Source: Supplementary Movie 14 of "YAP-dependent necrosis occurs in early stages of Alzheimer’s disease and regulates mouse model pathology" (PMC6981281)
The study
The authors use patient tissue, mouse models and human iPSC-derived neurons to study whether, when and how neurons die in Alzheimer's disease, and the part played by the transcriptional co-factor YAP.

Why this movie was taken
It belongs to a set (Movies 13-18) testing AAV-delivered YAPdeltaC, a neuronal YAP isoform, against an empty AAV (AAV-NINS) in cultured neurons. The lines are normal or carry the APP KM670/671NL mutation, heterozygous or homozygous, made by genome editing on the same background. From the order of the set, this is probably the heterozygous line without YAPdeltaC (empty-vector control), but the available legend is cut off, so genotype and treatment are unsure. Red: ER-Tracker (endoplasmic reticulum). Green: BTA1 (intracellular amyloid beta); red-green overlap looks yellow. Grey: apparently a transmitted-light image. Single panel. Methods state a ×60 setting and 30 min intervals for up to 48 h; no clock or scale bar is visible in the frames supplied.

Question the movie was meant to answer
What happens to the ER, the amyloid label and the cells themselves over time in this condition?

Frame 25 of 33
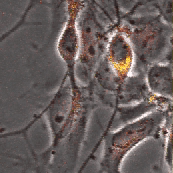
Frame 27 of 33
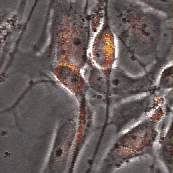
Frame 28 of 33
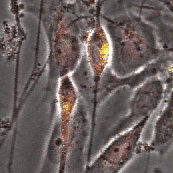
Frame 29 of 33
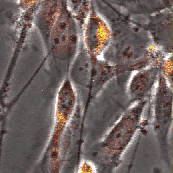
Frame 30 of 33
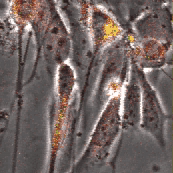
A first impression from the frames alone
A standing ER-Tracker/BTA1 reservoir in the process precedes the nucleus, receives it, and is left behind when the nucleus retreats. Seen: by frames 25-26 a labelled streak already lies well below the soma, beside or inside the lower process, while the soma's own bright label is at its upper side. In frames 28-29 the nucleus comes down to it and the label forms a continuous stream. In frames 30-31 the nucleus backs up and the label stays low. In frame 32 the nucleus returns partway. In frame 33 the patch is no longer seen. Known: many migrating neurons move organelle-rich cytoplasm into the leading process before the nucleus follows. Inference: the ER may be docked at a site in the process while the nucleus shuttles relative to it, including a retreat of more than a soma length, which simple forward two-step migration would not predict. Main alternative: the streak belongs to the flat cell whose nucleus lies beside it in frames 24-26 and again in 31-33.

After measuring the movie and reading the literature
Nucleus and membrane store shift apart once
In one cultured human cell, a mass of dye-labelled internal membrane and the nucleus changed their spacing as the nucleus came down to it and then backed away, which looks like the known start-and-stop crawling of young neurons rather than a store fixed in place.

The tests that would settle this finding (z-stacks, a cell-specific reporter, a second ER marker, perturbation) cannot be run here, and the one testable strong word, 'standing', failed. What remains is one cell, with one nuclear approach, one retreat and a partial return; none of five other movies shows the same sequence.

In seven profiled frames (25-28, 30-32) the label forms a band centred on a dark process seen in phase contrast, several-fold brighter than tissue 10 pixels to either side. The brightest process label lies 50-61 pixels below the nucleus in frames 25-27, 20-21 in frames 28-29 and 62-84 in frames 30-32, while the nucleus moves up 41 pixels over two intervals. Fixed spots argue against stage drift, though they are obscured in some frames.

Several measurements go against the first reader. The patch's lower end moves from about y 112 to the frame edge and back. In the first retreat interval it rises with the nucleus; only in the second does it stay. A dim band still joins soma and patch, total red is not conserved, and in frame 33 the patch may simply be outside the field. So the two parts change spacing, but a fixed docking site or full detachment is not shown.

Ownership is also uncertain. In frames 25-27 the patch follows the flat cell's nucleus as well as it follows the neuron's. Its green/red ratio, 0.18-0.26, is above seven of eight flat-cell regions (0.10-0.16), but the eighth is 0.18 and the neuron's own soma falls to 0.12 in frame 33. Continuity with the soma in frames 28-30 favours the neuron.

The paper does not discuss this. Fig. 10g uses this movie, cropped to the first neuron, with the second cell only at the edge of the last panel. The full legend makes it the heterozygous line after AAV-YAPdeltaC. The supplementary PDF and peer-review file were only searched by keyword.

The closest opened paper describes mouse interneurons whose centrosome can go far ahead with ER and Golgi, and whose nuclei move forward and backward while the centrosome stays in an ER/Golgi domain. Granule neurons and glioma cells show related behaviour. The simplest reading is ordinary nucleokinesis with a reversal, inferred rather than tested. New here is only a single human-culture example in which the amyloid dye goes with the membrane mass; cause, and any effect of APP or YAPdeltaC, are untested.

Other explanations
1. Flat cell's label. For: in 24-27 it stays near that nucleus; frame 24 granular cluster beside it; green ratios overlap in part. Against: width and position match the process; in 31-32 it is about 20 px below the nucleolus after being above it in 25-27. About 0.1 for 28-32, about 0.4 for 25-27.
2. Another neurite or off-screen cell along the same line. For: neurites cross in 25-27. Against: continuity with the soma in 28-30. About 0.15.
3. Soma identity swap (27-28 or 32-33). For: shape change; green ratio 0.12 in frame 33. About 0.15.
4. Drift, focus or overlay artefact. Focus could change brightness and total red, which is not conserved; it does not explain lateral match or nuclear retreat. About 0.05.
5. ER ballooning or Abeta leakage: no balloon seen at the patch by eye. Under 0.05.
6. Interkinetic nuclear movement in a progenitor: a cell resembling metaphase in Movie 15 frame 29; this cell does not divide in view. Not excluded, about 0.1, overlapping the main reading.

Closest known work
Nearest: PMC4522564 (opened; mouse MGE interneurons). Its text says that during nuclear rest the centrosome can migrate far from the nucleus with ER and Golgi, and that on N-cadherin it stays in a domain with Golgi and ER vesicles even when the nucleus moves forward and backward. Same: ER-rich domain apart from the nucleus, nuclear reversal. Left as new: only a single example in a human iPSC-derived culture with ER-Tracker and BTA1.
PMC4289176 (opened): Golgi positioning before nucleokinesis, granule neurons. PMC5532600 (opened): review of dilation/swelling with Golgi and centrosome. PMC10695954 (opened): polarity reversals in interneurons. PMC3972233 (opened): nuclear oscillation in bipolar glioma cells.
PMC6724882: tried, not in the open collection. PMC7118143 (human iPSC neuron migration): listing only, not opened.

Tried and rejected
Phase-correlation drift correction: inconsistent, shifts up to 82 px; replaced by spot tracking, which fails in some frames. Frame 26 automatic peak found the trailing upper label and was not used. Flanks in 31-33 contain flat-cell signal. Green/red ratio overlaps between cell types in part. Red total not conserved. Stationary docking rejected by movement of the lower end. 'Over two nuclear lengths' from my earlier draft withdrawn: nuclear length was not measured. 'Detached' also withdrawn.

